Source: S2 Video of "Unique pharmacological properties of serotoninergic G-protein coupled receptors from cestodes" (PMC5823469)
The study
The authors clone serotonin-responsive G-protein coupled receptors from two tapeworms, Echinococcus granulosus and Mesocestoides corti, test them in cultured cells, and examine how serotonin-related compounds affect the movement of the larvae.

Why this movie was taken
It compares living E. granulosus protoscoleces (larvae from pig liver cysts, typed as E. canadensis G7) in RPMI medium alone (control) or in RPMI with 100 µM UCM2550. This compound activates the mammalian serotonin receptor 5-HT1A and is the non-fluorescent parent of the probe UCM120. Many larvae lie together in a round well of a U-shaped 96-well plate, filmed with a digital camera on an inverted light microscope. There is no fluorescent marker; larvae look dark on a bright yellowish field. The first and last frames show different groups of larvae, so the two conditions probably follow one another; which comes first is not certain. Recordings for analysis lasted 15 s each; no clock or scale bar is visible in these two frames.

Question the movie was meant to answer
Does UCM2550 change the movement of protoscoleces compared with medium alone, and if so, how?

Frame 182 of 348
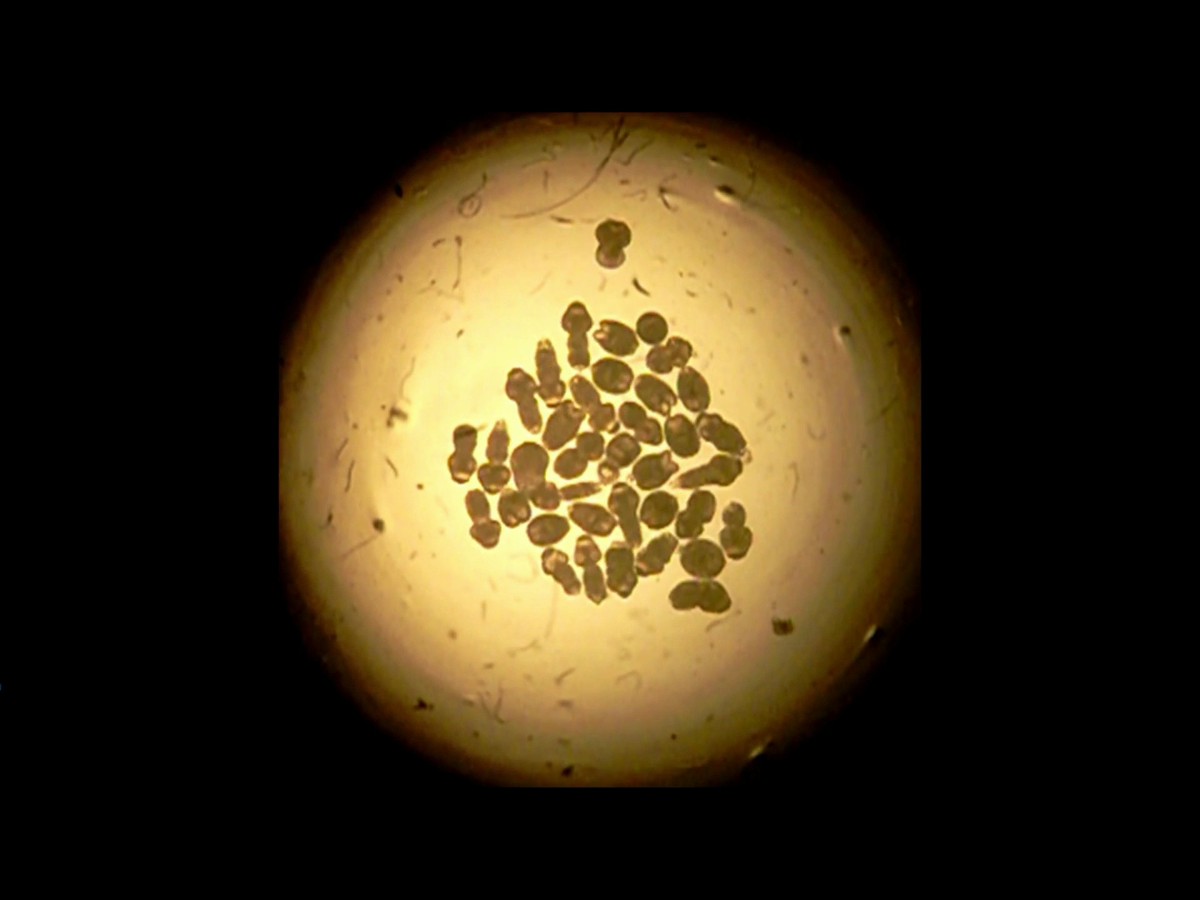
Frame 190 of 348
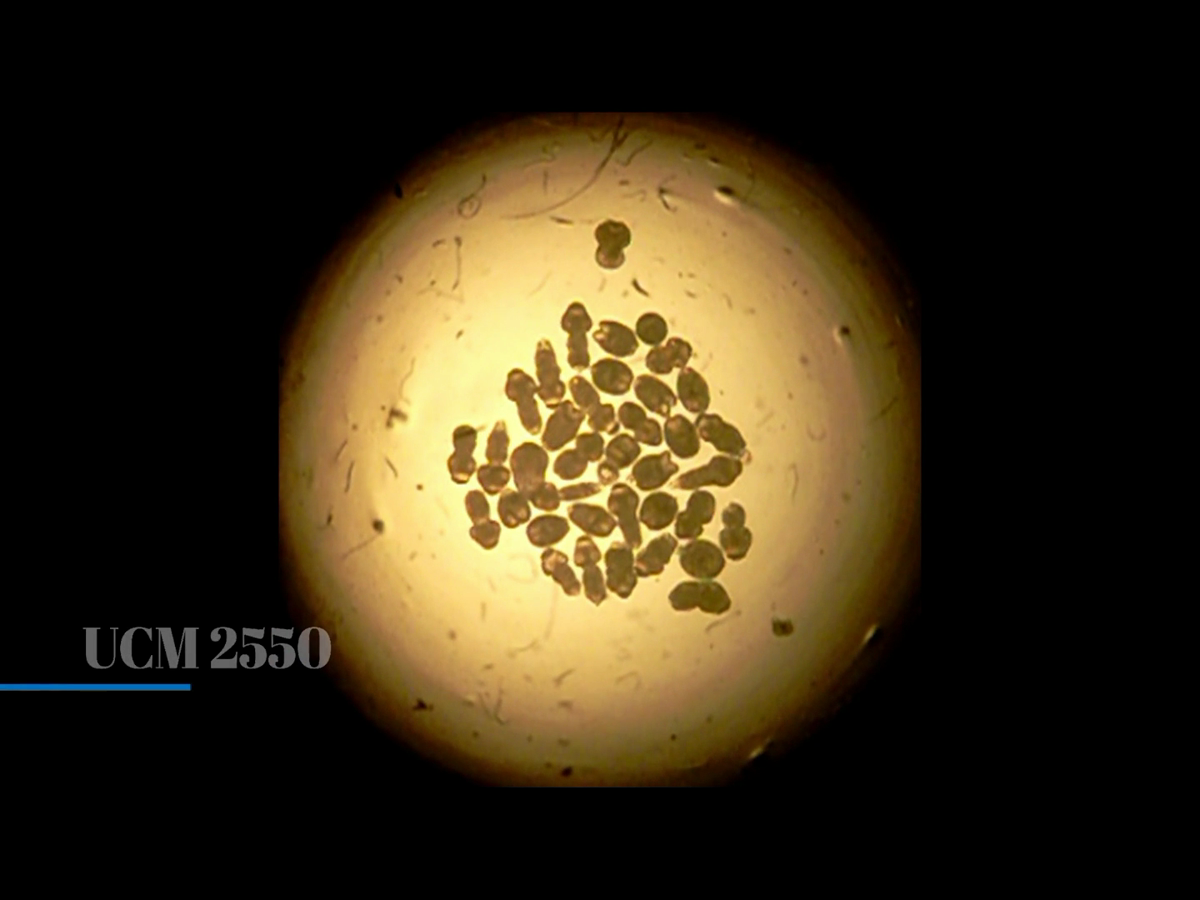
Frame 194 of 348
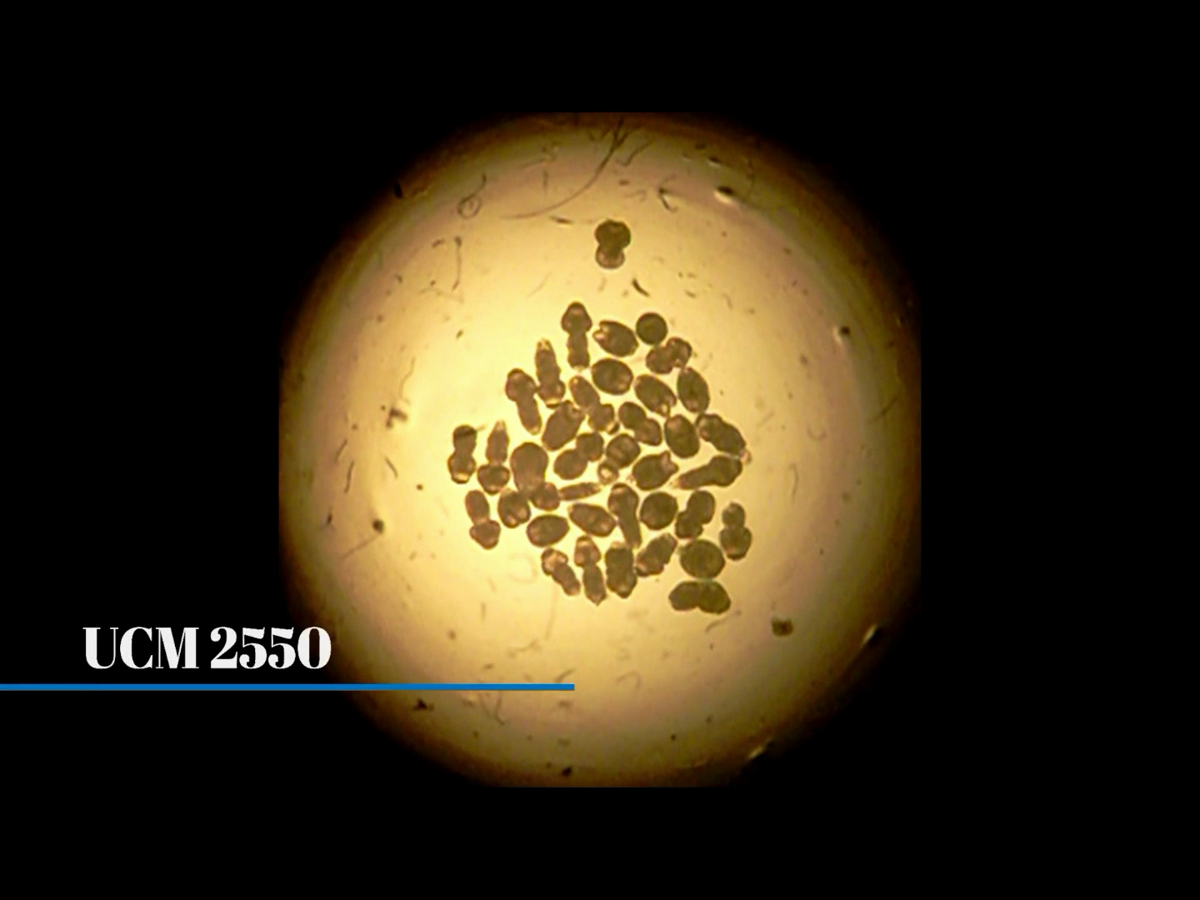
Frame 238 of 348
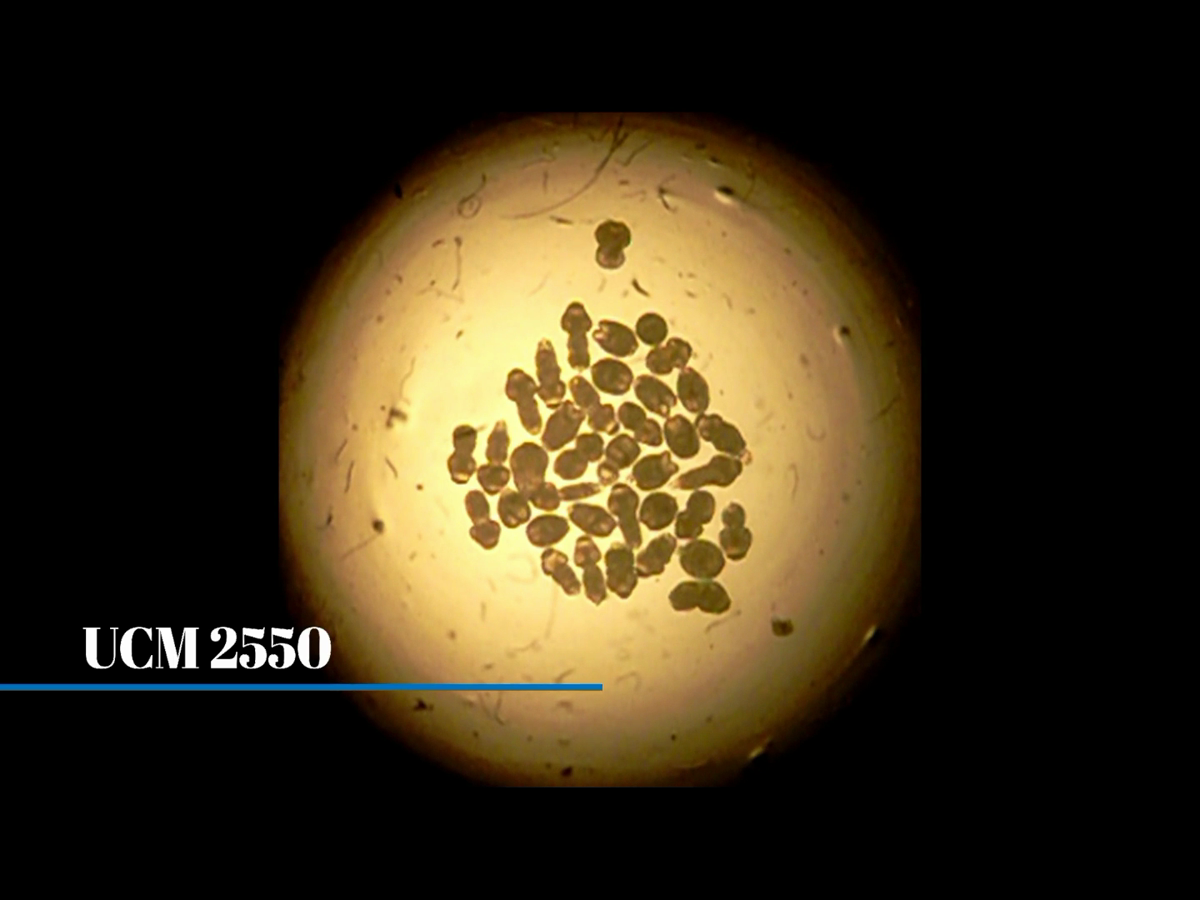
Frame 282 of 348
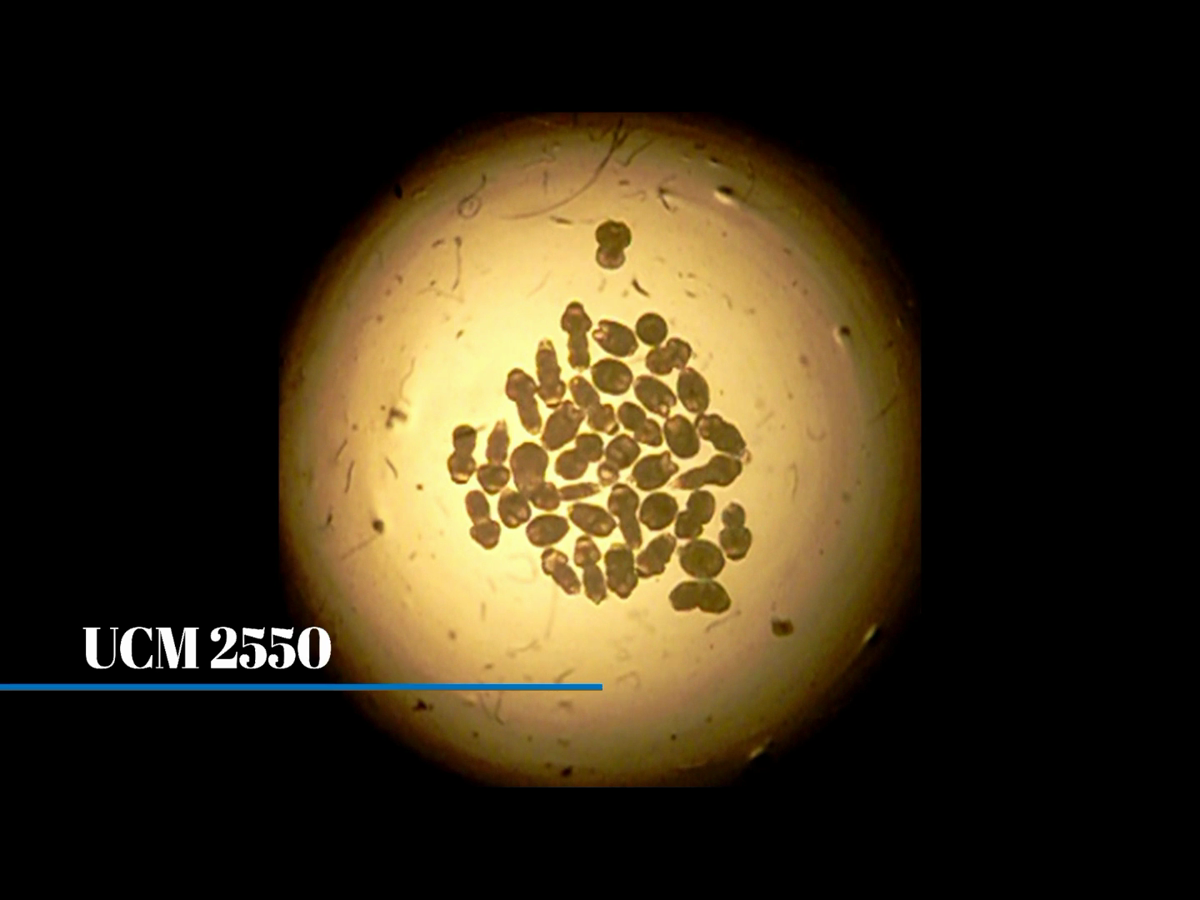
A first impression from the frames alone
A mammalian 5-HT1A agonist is associated with near-complete, group-wide loss of visible movement. Seen: the treated larvae hold waists, tips and angles for about 165 frames, while several control larvae bend, stretch or shorten in a clip of similar length. Earlier notes put treated change at about a twentieth of control over 44 frames. Known: serotonin is usually excitatory to flatworm muscle. Inference: a compound that activates a mammalian serotonin receptor may here block an excitatory receptor, activate an inhibitory 5-HT1-type receptor, act off target or poison the larvae. The mismatch with the expected excitation is the main point of interest. One group per condition is shown, with no view before exposure.

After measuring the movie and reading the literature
Serotonin-type drug slows tapeworm larvae, without full stillness
In this movie, a group of tapeworm larvae kept in a drug that switches on a human serotonin receptor moves far less than an untreated group, as the paper itself reports and plots, although very small, slow changes build up in part of the group.

Tapeworm larvae (protoscoleces) bend, stretch and work their suckers. The movie shows an untreated group, then a different group in 100 µM UCM2550, which activates the mammalian 5-HT1A receptor. The first reader saw near-complete loss of movement and found it odd, since serotonin normally excites flatworm muscle.

What cannot be tested comes first: there is one well per condition, no view before exposure, no vehicle well, no washout and no viability view of these larvae. No other movie shows this compound.

The reduction is real in these two wells. None of 48 treated larva-sized pieces exceeds the control median at any of four intervals; only at 119 frames do 3 of 48 control pieces fall below the treated median. Over 30 frames none of 48 treated pieces exceeds the 95th percentile of static debris, while 30 of 48 control pieces do. Frame duplication is the same in both clips, and the picture hardly drifts. The measure also detects the vigorous larva in serotonin in S1 Video.

Over the whole clip, 'near-complete' is somewhat too strong. Treated change climbs while debris stays flat; by 119 frames 21 of 48 pieces exceed the debris 95th percentile and 9 of 48 exceed all debris. A laxer comparison with blank background gave 48 of 48, which I no longer rely on. The lone larva away from the cluster changes too. About 30% of residual change is the pieces' own translation. The rest may be slow muscle activity, rotation, settling or passive relaxation.

The main finding is in the source paper. Its text says motility was inhibited and cites this movie. Fig 6F shows pixel change falling roughly tenfold at 100 µM, and Fig 6E a fall in an independent device. My approximation of their projection gives 8-17% of control with one-pixel rims removed, 27-34% without. Methods report replicates and no DMSO effect in the tracker. Toxicity was tested, but a word search finds no stated result.

Mechanism is untested. The authors note that some larval serotonin receptors may raise cAMP and others lower it. Their 2021 paper, opened, places a 5-HT1-type receptor in protoscolex nerves, and 5-HT1 agonists paralyse a nematode. Action on 5-HT7-type receptors, as with schistosome blockers, and off-target or toxic action are as plausible. I found no test of UCM2550 on a cestode receptor.

Verdict: a real, slightly overstated effect, already stated and plotted. What is left as new is a faint residual change in part of one well, of unknown cause.

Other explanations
Cause of the reduction (sharing the remaining 10%): 
1. Well-to-well difference in starting activity or temperature, about 4%. For: no before view. Against: replicates in Fig 6.
2. Larvae dead before the drug, about 2%. For: no viability view in this well. Against: eosin-tested stock over 95% viable, basal recordings in the tracker.
3. Vehicle, about 2%. For: the video control is RPMI alone. Against: no DMSO difference in the tracker.
4. Clip speed, duplicates or drift, about 2%. Against: checks.
Mechanism, given a drug effect:
5. Block, partial agonism or desensitisation at excitatory 5-HT7-type receptors, about 25%. For: LSD is an agonist at two cestode receptors and an antagonist at the third, and basal receptor activity may support movement; receptor blockers depress schistosome contraction. Against: no UCM2550 receptor test found.
6. Off-target or toxic, about 40%. For: high dose; Methods say toxicity was tested at the maximal doses, but a word search found no stated outcome. Against: video inhibition reported from 0.1 µM; slow change in the lone larva argues only weakly against death, as passive relaxation or settling could do it.

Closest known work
Nearest: PMC5823469 (opened, source): same movie, compound, larvae, dose and result, plotted with dose series. Left as new: only a faint slow residual change, of unknown cause.
PMC8584985 (opened): same group, 2021; Eca-5-HT1a, a 5-HT1-type receptor in protoscolex nerves with predicted Gi coupling; discusses slowing through SER-4 and a piperazine 5-HT1 agonist as anthelmintic. Differs: no match for UCM.
PMC4415803 (opened): 8-OH-DPAT and PAPP paralyse C. elegans through 5-HT1-type receptors, 8-OH-DPAT via the human one. Differs: nematodes.
PMC3894222 (opened): a 5-HT7-like schistosome receptor drives movement, and antagonists abolish the serotonin effect; DPAT activates it in cells. Differs: excitatory direction.
PMC4871480 (opened): blockers of that receptor depress contraction; bromocriptine impairs movement for long. Differs: antagonists.
PMC5448807 (abstract only, not opened): movement-based drug screen on E. multilocularis protoscoleces.

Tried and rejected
My own first statement that all 48 treated pieces keep changing: withdrawn, since it rests on a flat-background null; static debris gives 21 of 48, or 9 of 48 by the strictest cut. Playback or duplicate-frame artefact: no sign, same cadence. Stage drift: debris change is flat with lag. Rigid sliding of each piece: removes 4.89 to 3.44 grey levels, about 30%; rotation not tested. One common slide: treated directions weakly aligned, resultant 0.30 vs 0.20 in control. Neighbour pushing as the sole cause: the lone treated larva also changes, n = 1. Optical-flow size as evidence: not relied on, because of flow in blank control background. Searches on UCM2550 and on serotonin with Echinococcus found no second report in flatworms, titles and abstracts only.

